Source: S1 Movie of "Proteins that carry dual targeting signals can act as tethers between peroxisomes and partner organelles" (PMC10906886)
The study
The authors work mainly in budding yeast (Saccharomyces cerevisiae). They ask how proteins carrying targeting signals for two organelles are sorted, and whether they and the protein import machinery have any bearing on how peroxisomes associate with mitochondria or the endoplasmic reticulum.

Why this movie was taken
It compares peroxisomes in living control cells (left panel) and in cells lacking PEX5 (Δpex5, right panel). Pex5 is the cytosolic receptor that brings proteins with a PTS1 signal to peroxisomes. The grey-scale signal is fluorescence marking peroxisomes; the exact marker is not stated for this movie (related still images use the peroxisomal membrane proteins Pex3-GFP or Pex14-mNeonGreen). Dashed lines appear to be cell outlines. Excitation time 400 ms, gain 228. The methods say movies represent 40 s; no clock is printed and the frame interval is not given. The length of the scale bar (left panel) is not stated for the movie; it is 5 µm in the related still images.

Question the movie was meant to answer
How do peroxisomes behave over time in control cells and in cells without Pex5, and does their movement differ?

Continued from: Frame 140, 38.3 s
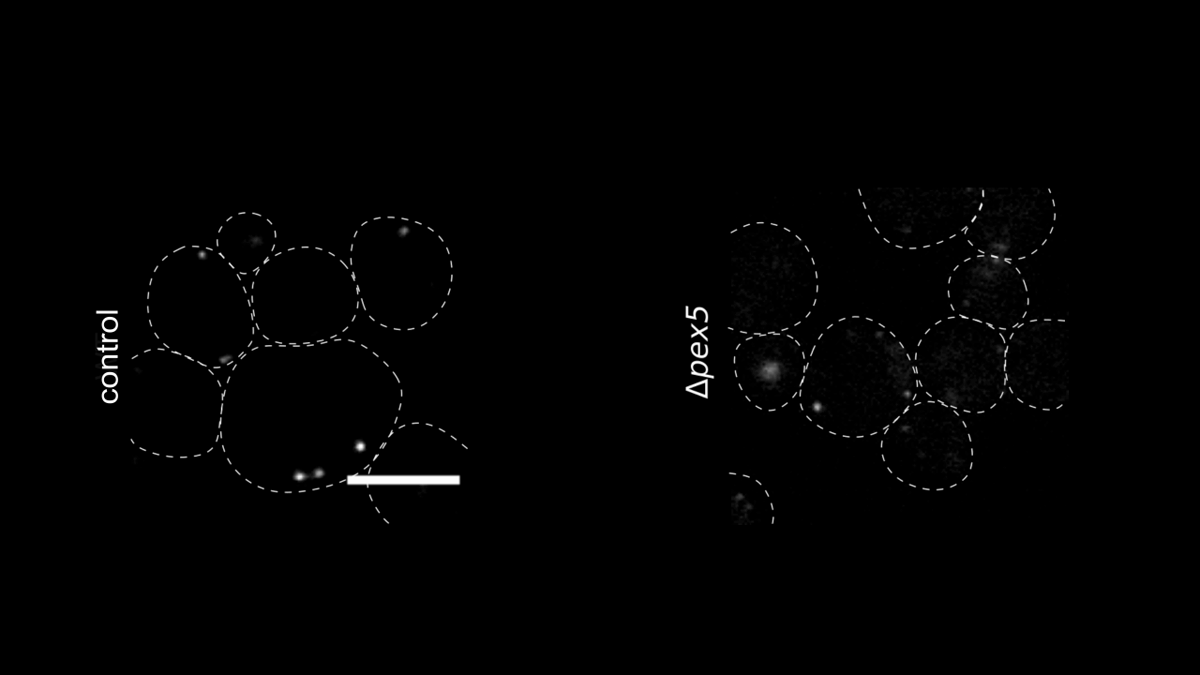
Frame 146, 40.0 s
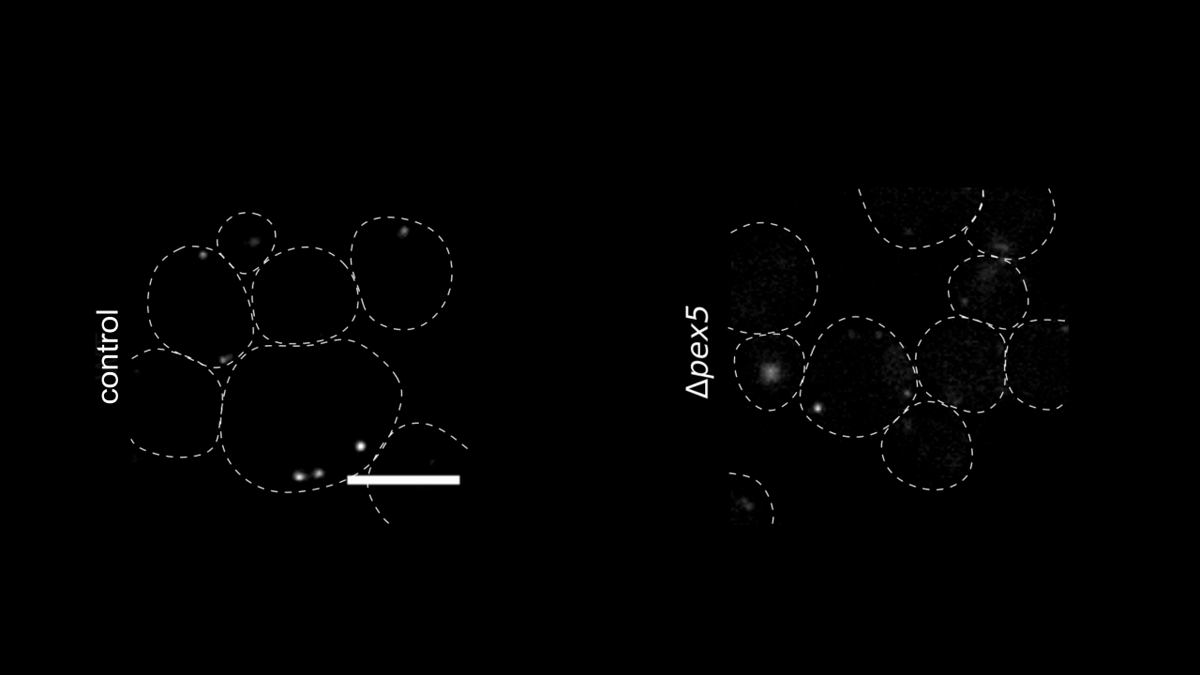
Peroxisomes in the small upper Δpex5 cell show both retention and restlessness. The punctum that had been creeping along the edge now stops and holds its place, which fits a loose or intermittent tether better than continuous transport. Nearer the upper border, a signal sharpens at 38.6 s and spreads into haze by 39.2 s, while the compact spot at the contact weakens; rapid movement through depth is the likeliest cause. In the partial cell at the lower edge, the two puncta draw together until they touch but can still be told apart. The small left cell ends with a sharp peak, so its peroxisomes are back in focus.

The large Δpex5 cell keeps its peripheral puncta, and the returning member of its upper pair is still visible near its old site, strengthening the case for retention. Bright control peroxisomes stay pinned, and the close pair ends as two bodies with no completed division seen. Over the whole movie, loss of Pex5 is associated with more local wandering in some cells, without a clear directed run. A few dim control peroxisomes wandered too, so the contrast is partial, and weak mutant signal and few cells limit it further.

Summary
Yeast peroxisomes are positioned by a balance of anchoring and movement. From other work, Inp1 tethers them to the plasma membrane at the mother-cell cortex (PMC7659723), other organelle contacts hold them too, and Myo2 pulls some along actin. Overexpressed proteins with competing targeting signals bring peroxisomes and mitochondria together (PMC7217942), so Pex5 could add to tethering during import.

Bright control peroxisomes stayed pinned: the close pair and its neighbour in the large cell kept their places from 0 to 40 s. Dimmer ones did not. One in the partly visible lower cell shifted about 0.7 µm in 1.4 s (taking the bar as 5 µm), an inner one in the upper right cell drifted about 0.5 µm and was lost by about 10 s, and a cortical one there slid along the edge, turned back after 27 s and nearly vanished.

Δpex5 cells kept discrete peroxisomes, but some wandered. In the small left cell, a compact body emerged from a broad signal by 6.3 s, reversed after 8.8 s, and overlapped its neighbour by about 16 s. In the lowest complete cell, one crossed about 2 µm between 4 and 10.5 s, if it is the same body throughout; three others were later held at fixed sites. One in the right-edge cell moved between 7 and 14 s. The large Δpex5 cell retained peripheral puncta throughout. Both strains dimmed, probably by bleaching and defocus.

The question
The movie answers partly. Bright control peroxisomes are stationary, whereas a subset in Δpex5 cells moves locally and sometimes reverses, without a clear directed run. Comparing 0.0, 6.3 and 11.6 s shows this best: the control pair does not shift, while peroxisomes in the small left and lowest complete Δpex5 cells rearrange. The 32.8 and 40.0 s frames show that retention persists in the large mutant cell. This fits weaker tethering without Pex5, but the difference is one of degree: dim control peroxisomes also move, and control peroxisomes wander in another movie of the study. The movie does not identify a lost partner, because neither mitochondria nor ER is labelled. Few cells, weak mutant signal and movement in depth limit the comparison. About 100 separate images over 40 s suggest 0.4 s per image, matching the excitation time, so rough distances and times can be given but not a fair strain average.

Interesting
1. The brightest peripheral peroxisome in the large Δpex5 cell creeps about 0.3 µm along the edge, mostly before 17 s, then pauses and shifts slightly back and forth. Another in that cell ends almost where it began, which argues against whole-field drift. It may be held by a sliding tether or moving partner. Moderate confidence in the motion, low in the cause. Test: track peroxisomes with labelled plasma membrane, cortical ER and mitochondria, with and without Inp1.

2. The peroxisomes that move most are dim ones in both strains, and in Δpex5 many lie in small cells. Cell age, budding state, shallow geometry or peroxisome size could therefore contribute besides Pex5; from other work, Inp1 favours mother-cell retention. Low confidence, with so few cells. Test: three-dimensional tracking with bud-scar staining in matched control and mutant cells, comparing peroxisomes of equal brightness, plus *inp2* deletion or actin disruption.

3. The close control pair stays together, with weak signal between its members through most of the movie. It could be a thin membrane link before fission, a dim third body, shared anchoring, or overlapping blur. Low confidence. Test: super-resolution imaging or correlative electron microscopy, photobleaching one member, and comparison with *vps1 dnm1* mutants.

